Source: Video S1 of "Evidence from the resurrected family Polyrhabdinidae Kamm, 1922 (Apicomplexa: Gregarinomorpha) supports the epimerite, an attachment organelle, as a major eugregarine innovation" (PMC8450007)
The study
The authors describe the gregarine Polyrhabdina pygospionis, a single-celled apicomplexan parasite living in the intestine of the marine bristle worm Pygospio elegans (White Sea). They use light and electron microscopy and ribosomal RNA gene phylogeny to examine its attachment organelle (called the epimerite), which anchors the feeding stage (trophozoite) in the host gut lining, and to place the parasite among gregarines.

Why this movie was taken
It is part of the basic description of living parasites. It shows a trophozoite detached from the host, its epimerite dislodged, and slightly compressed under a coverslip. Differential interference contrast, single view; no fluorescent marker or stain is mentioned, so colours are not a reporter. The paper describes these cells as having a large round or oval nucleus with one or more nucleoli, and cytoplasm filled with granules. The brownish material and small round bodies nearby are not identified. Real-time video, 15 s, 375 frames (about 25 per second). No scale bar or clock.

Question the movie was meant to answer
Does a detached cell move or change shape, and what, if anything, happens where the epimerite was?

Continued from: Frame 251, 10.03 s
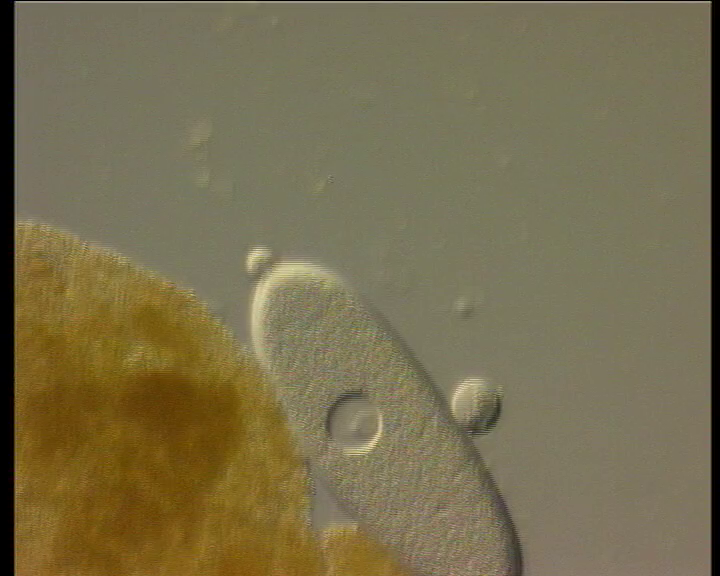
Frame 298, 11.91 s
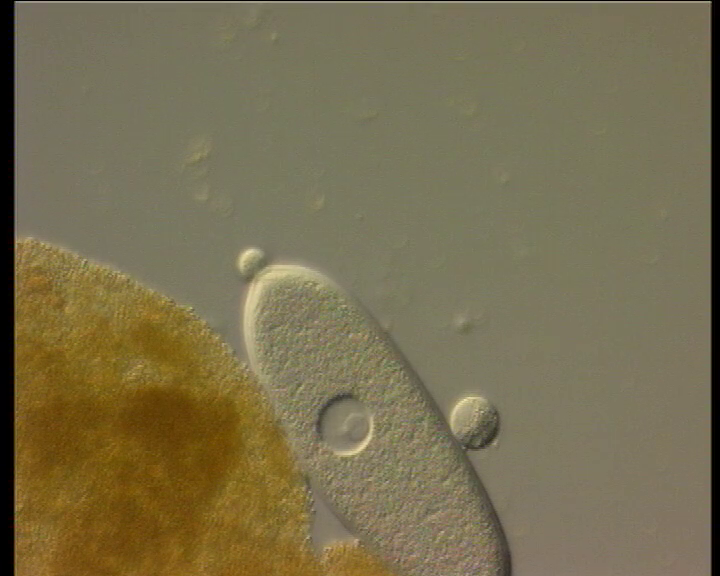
The trophozoite is still gliding, but it is losing speed. Once the shared drift is removed, nucleus, front and knob advance together by about 4% of body length in 1.9 s. Roughly two-thirds of that gain comes in the first second, so the pace falls to perhaps a quarter of the initial rate. The visible body stays straight and hardly turns any more. Friction against the mass, weaker adhesion or a tiring surface motor could each explain the slowing.

The faint particle on the free flank now runs forward the whole time, from behind the small round body, past it and on toward the front, at about a quarter of a body length per second. That is about four times the cell's best gliding speed, and it hugs the pellicle throughout. It may be a swimming bacterium or a particle carried on the pellicle; if carried, the surface is transporting material forward while the cell slows. The small round body stays put.

The knob remains joined at the presumed epimerite site without leakage. With focus steady, its tip still moves outward from the cap by about 0.3% of body length, so it is slowly swelling. The nucleolus is simply clearer now that the motion smear has gone.

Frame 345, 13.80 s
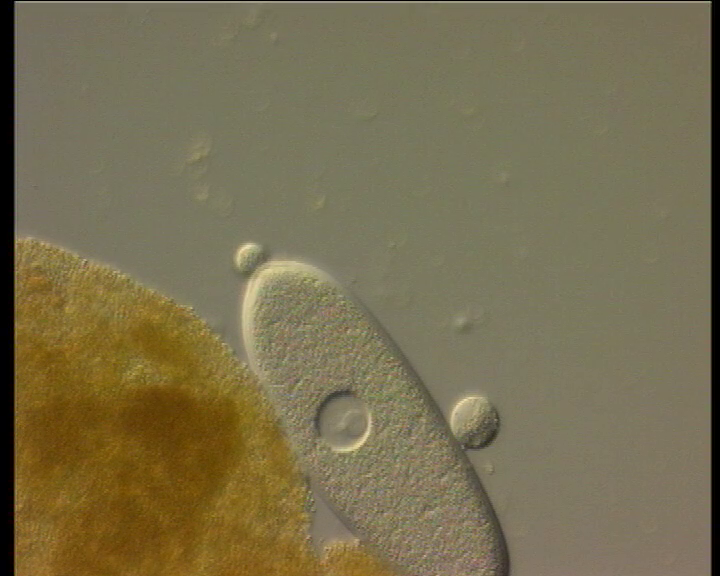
The trophozoite has nearly stopped gliding. Nucleus, front and knob advance together by only about 1% of body length in 1.9 s, most of it before about 12.8 s. The mass and the small round body stay put, so this is a true slowing of the cell. No bend, constriction or wider body accompanies it. Lost traction, friction against the mass or a failing motor all remain possible, and so does an ordinary pause: in Gregarina, gliding is usually discontinuous with multiple stops (PMC3849649).

The pellicle still carries traffic. The forward-running particle reaches the front shoulder by about 12.9 s, and from about 13.0 s a second faint particle leaves the rear of the free flank and takes the same path forward, speeding up as it goes. Two particles on one route suggest transport along the pellicle, though bacteria remain possible. Farther off the surface, a speck behind the small round body and another beyond the front shoulder drift slowly rearward. Such opposite movement could mean a slipping surface motor with counterflow outside it.

The knob stays joined at the presumed epimerite site and its tip moves outward by another 0.3–0.4% of body length, although the cell has almost stalled. It therefore swells independently of gliding, without visible detachment or leakage.

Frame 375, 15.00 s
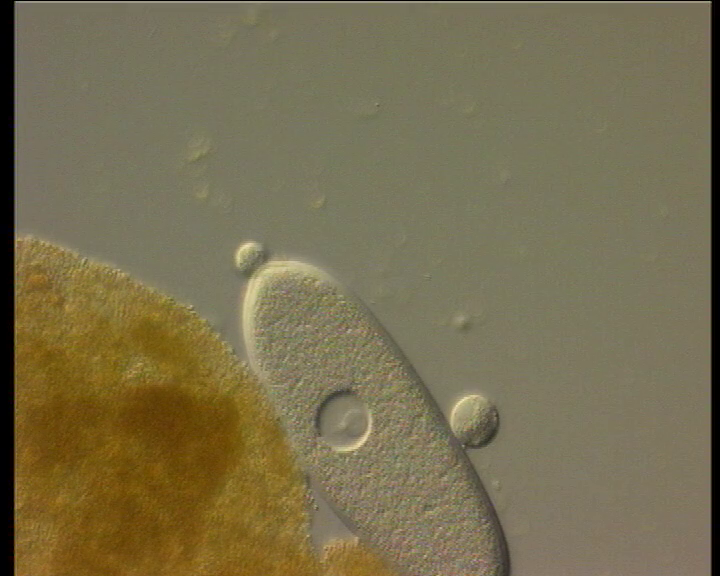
The trophozoite has stopped gliding forward. Over these 1.2 s its nucleus and front gain nothing; in the last half second the mass, small round body and distant specks shift slightly together while the cell holds its place, so it ends about 0.3% of body length farther back against them. The visible body stays straight and unconstricted.

The free flank is still active. A second faint particle runs forward along the pellicle, past the small round body toward the level of the nucleus, at about a quarter of a body length per second, the same speed as the first one. Just outside, the speck behind the round body slides rearward by about 3–4% of body length, while distant specks show no general current. If surface material carries the particles, the pellicle's motor may still be running without useful traction, which would favour slippage or blockage over motor failure. Local flow or bacteria remain possible.

The knob stays joined at the presumed epimerite site and still edges outward from the cap. Compared with the small tuft at the start, its tip now projects about 3% of body length farther, while the round body beside the flank has kept its apparent size, so focus alone does not explain the change. It is probably a bleb of cytoplasm swelling where the epimerite was lost. No granules visibly escape. A detached cell can thus glide rigidly for about 12 s, and its front bulges without bursting.

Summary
The trophozoite is a single cell with a stiff pellicle, normally anchored in the gut lining by its epimerite. Freed from the host, it glides with the former attachment end leading. It gains about 60% of its body length on the brownish mass over 15 s, while nucleus and granules travel with the body and no peristaltic wave appears. This suggests force made at the pellicle, as by actin and myosin in other apicomplexans, though no motor is visible.

The pace is about 6–7% of body length per second until about 5 s, and stage movements do not interrupt it. The axis turns about 13° away from the mass in all, more than half of it in the first 3.5 s, probably as the flank pivots there. The cell then slows smoothly until it nearly stops after about 12.8 s. Friction, lost traction, a failing motor or an ordinary pause could each explain this; Gregarina glides with multiple stops (PMC3849649).

At the epimerite site, a small tuft at 0.00 s becomes a discrete knob by 5.78 s and a larger, round, finely granular body on a narrow junction at 15.00 s. Its tip moves out steadily, by about 3% of body length in all.

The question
The movie answers both parts for one cell. A detached cell can move: nucleus and front advance together past the mass between 0.00, 5.78 and 9.75 s, and not at all from 13.80 to 15.00 s. It shows no clear change in overall body shape. A lengthening of up to about 3% by 9.75 s cannot be excluded, because turning alters the shading of its ends, and the rear leaves view after about 10 s.

At the epimerite site, a slowly swelling bleb appears, probably cytoplasm pushing out where the epimerite was lost. It keeps growing at steady focus after the cell stalls, while the small round body keeps its apparent size throughout, so focus alone does not explain it. In another polychaete gregarine, Ancora sagittata, a small drop of cytoplasm appears at the front of dislodged trophozoites, and detached cells glide (PMC5452951). A swelling remnant or adhering host material remains possible. No granules escape freely, so the front stays apparently closed. Only one compressed cell was filmed.

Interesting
1. The bleb may be a controlled, membrane-bound outflow at the torn attachment site. In Ancora the attachment organelle is covered by a single plasma membrane, without the inner membrane complex (PMC5452951), so this may be the weak spot where compression pushes cytoplasm out. Confidence is high for growth, low for its content and cause. A membrane dye, a viability dye and imaging over minutes with and without compression would show whether it seals, pinches off or bursts.

2. The small round body beside the flank is finely granular, like the late knob. It could be a droplet shed earlier by this or another trophozoite, or a host cell. Confidence is low. Filming from the moment of detachment, then staining for DNA and amylopectin, would distinguish these.

3. Particles move along the free flank in both directions. One hugging the rear flank slips backward in the first 1.4 s, while the cell glides. From about 9 s one, and from about 13 s another, run forward along the pellicle at about a quarter of a body length per second, even after the cell has stalled, while specks farther out drift rearward. The pellicle may transport surface material independently of traction. Confidence is moderate for the movement, low for the cause, because bacteria or local flow are possible. Coating cells with beads, with and without actin or myosin inhibitors, would test it.

